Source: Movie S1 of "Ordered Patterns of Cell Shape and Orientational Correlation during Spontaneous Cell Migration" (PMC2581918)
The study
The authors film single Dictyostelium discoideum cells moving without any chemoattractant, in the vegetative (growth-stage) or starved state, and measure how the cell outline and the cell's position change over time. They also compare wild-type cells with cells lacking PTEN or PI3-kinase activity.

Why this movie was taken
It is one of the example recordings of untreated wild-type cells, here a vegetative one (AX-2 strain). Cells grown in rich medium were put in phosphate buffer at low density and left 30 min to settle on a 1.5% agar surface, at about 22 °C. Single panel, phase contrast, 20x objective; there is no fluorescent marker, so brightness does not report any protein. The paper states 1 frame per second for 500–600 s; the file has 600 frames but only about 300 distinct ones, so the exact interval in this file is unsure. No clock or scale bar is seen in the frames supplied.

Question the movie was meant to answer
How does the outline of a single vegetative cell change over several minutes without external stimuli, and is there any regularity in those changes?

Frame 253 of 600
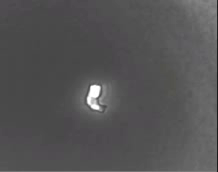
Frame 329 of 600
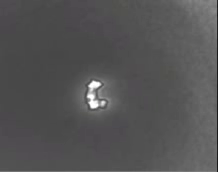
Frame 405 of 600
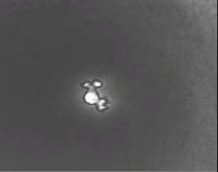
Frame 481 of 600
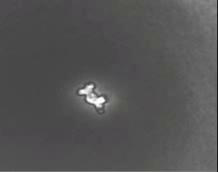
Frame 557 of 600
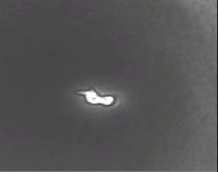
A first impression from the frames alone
The recurring forks may be partly macropinocytic cups, not only competing pseudopods. Seen: ends repeatedly show two corners with a hollow between them (head 223, 274-308 and 496-513; lobe 188, 393-411 and 530). Around 513 the head's inner arm has a distinct U-shaped tip. Some hollows later fill or close, and a round dark spot is in the body at 223, after the flank projection is absorbed. Known: axenic AX-2 cells in growth phase make many macropinocytic cups through broad Ras/PIP3 patches ringed by actin. Inference: some forks could be cups in profile, and some dark spots macropinosomes rather than contractile vacuoles. The notes did not consider this. It matters because cup making would add outline changes unrelated to direction finding, and PTEN or PI3-kinase mutants would change it too. Cups are often dorsal, and many forks here look like flat split pseudopods, so this is a hypothesis.

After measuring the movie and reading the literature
One forked tip closes, most do not
In a film of a crawling growth-stage amoeba, one of six forked tips seals around a small dark space while the other five flatten, fill or pull back, and one clearer sealing is seen in a second cell, so a few may be the fluid-swallowing cups known in this strain, but uptake of fluid was not tested.

What would decide the question cannot be run here: there is no third dimension, no Ras, PIP3 or actin marker, and no fluid tracer. So the shapes are seen; their cause is not tested.

Laboratory Dictyostelium in growth drink through cups raised from the surface. A cup in profile looks like a fork, but it should end by sealing round a lumen. Of the six forks named by the first reader, one does so convincingly. The head corners at 223-244 and 274-308 flatten, the U tip near 513 retracts, the lobe fork at 188 fills, and the one at 392-416 greys in with a trace of lumen in one sampled frame. The leading-lobe notch, open at 532-535, is enclosed at 537 and its spot is found in 10 of 11 frames to 547, though at only 3-12 grey levels and near clipping.

The dark spots differ. That of 145-167 is central, swells and vanishes abruptly, as a contractile vacuole would. The spot at 212-232, named in the finding, arises at the edge beside the absorbed projection and stays ambiguous. The spot at 555-592 is born away from the sealed fork.

A clearer event is in another wild-type vegetative cell, S3: a hook curls round a hollow, seals near 285 and keeps a round dark area to 300. Against a swallowed droplet, the area stays brighter than background and is gone at about 302. S2 shows one small case. These are three eye-checked events in three cells.

Automatic counts do not settle it. Closing against time-reversed opening is 11 to 4 in the three wild-type vegetative movies and 10 to 9 in the starved, pten- and pi3k1/2- movies. But the detector missed the S3 tip event, its S3 hit being elsewhere, most hits are unverified, and pi3k1/2- scored highest, at 8, under agarose with strong fringes.

So cup closure is a fair reading of a few events (about 0.55 that at least one is real) and a poor one for the recurring forks as a class. The nearest opened paper already shows that cups predominate in growing Ax2, and another shows how they close; only the possible sighting in these movies is added. The parts of the source paper examined do not mention cups; Figs 3, 4, 6, 7 and S1, S3-S7 were not opened. Whether cups affected its outline statistics or mutant comparison remains untested.

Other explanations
1. Pseudopod splitting or competition: about 0.85 for most named forks. For: 5 of 6 flatten, fill or retract without a convincing lumen. Against: does not by itself give the S1 537-547 or S3 285-300 ring.
2. Contractile vacuole for dark spots: about 0.85 for 145-167, 0.6 for 555-592, 0.45 for 212-232 (engulfed pocket about 0.35). For: dark spots recur; 145-167 is central, swells and is lost abruptly; hypo-osmotic buffer (established knowledge). Against for 212-232: origin at the edge, by the absorbed projection. No vacuole marker; untested.
3. Two pseudopods fusing, or a web filling between them: about 0.3 for S1 530-547. Same outline as a cup; not separable here.
4. Thin sheet with a thickened rim, or a fold, with no true lumen: about 0.3 for S3. For: the tip began as a thin grey flap at 236-256 and the lumen is brighter than background. Against: the hook visibly curls round and encloses the hollow.
5. Clipping, phase halo or compression: about 0.25 for S1 537, under 0.05 for S3, which is unclipped. Against for S1: present in 10 of 11 frames.
6. Chance automatic hits: near-equal time-reversed counts in S4, S7, S11 show single hits mean little.

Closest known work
Nearest: PMC5154761, opened, passages read. Vegetative Ax2 by lattice light sheet: macropinocytic cups predominate, pseudopods are <5% of large F-actin structures, early ruffles may not be classifiable, and PTEN- and PI3K1-5- cells take up less fluid (12.4 and 9.0 against 114.7). Same strain and stage. Differs: 3D reporters there, low-power phase contrast here.
PMC7614961, opened, passages read: cups close at lip or base; a pseudopod can occasionally be subverted into a cup; lifetimes 30-130 s.
PMC4374526, PMC2920832 on pseudopod splitting, PMC5813501 and PMC7616836: abstract openings only, not opened.
Left as new: only that possible cup closures can be seen in this study's own WT vegetative movies. The biology is known. No search result re-reads these outline patterns as cups; five literature searches are not exhaustive.

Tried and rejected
Mask, solidity and top-hat measures: the mask leaked into the concave side; not used. First notch-to-hole detector: missed the visible S1 537 event; discarded. Second detector: finds S1 537 (as 540) and S2 344, but misses the S3 tip event, so neither its counts nor its zeros decide anything. Its S1 hits at 120 and 372 were not viewed frame by frame; 211 is ambiguous; 260 looks like the bend between body and lobe rather than a fork; S2 286 showed no clear enclosed spot; S2 329 and 416 were not checked. S11 as a PI3K control: rejected, agarose sheet and fringes. S7 as a PTEN control: rejected, clipped. The 'main lobe' trace in a check followed the outer rim and is not used; S3 rows outside 282-300 follow other minima. Size in microns and lifetimes in seconds are not claimed: no scale bar, frame interval uncertain. Searches for macropinocytosis in buffer and contractile-vacuole timing gave no figure that I used.

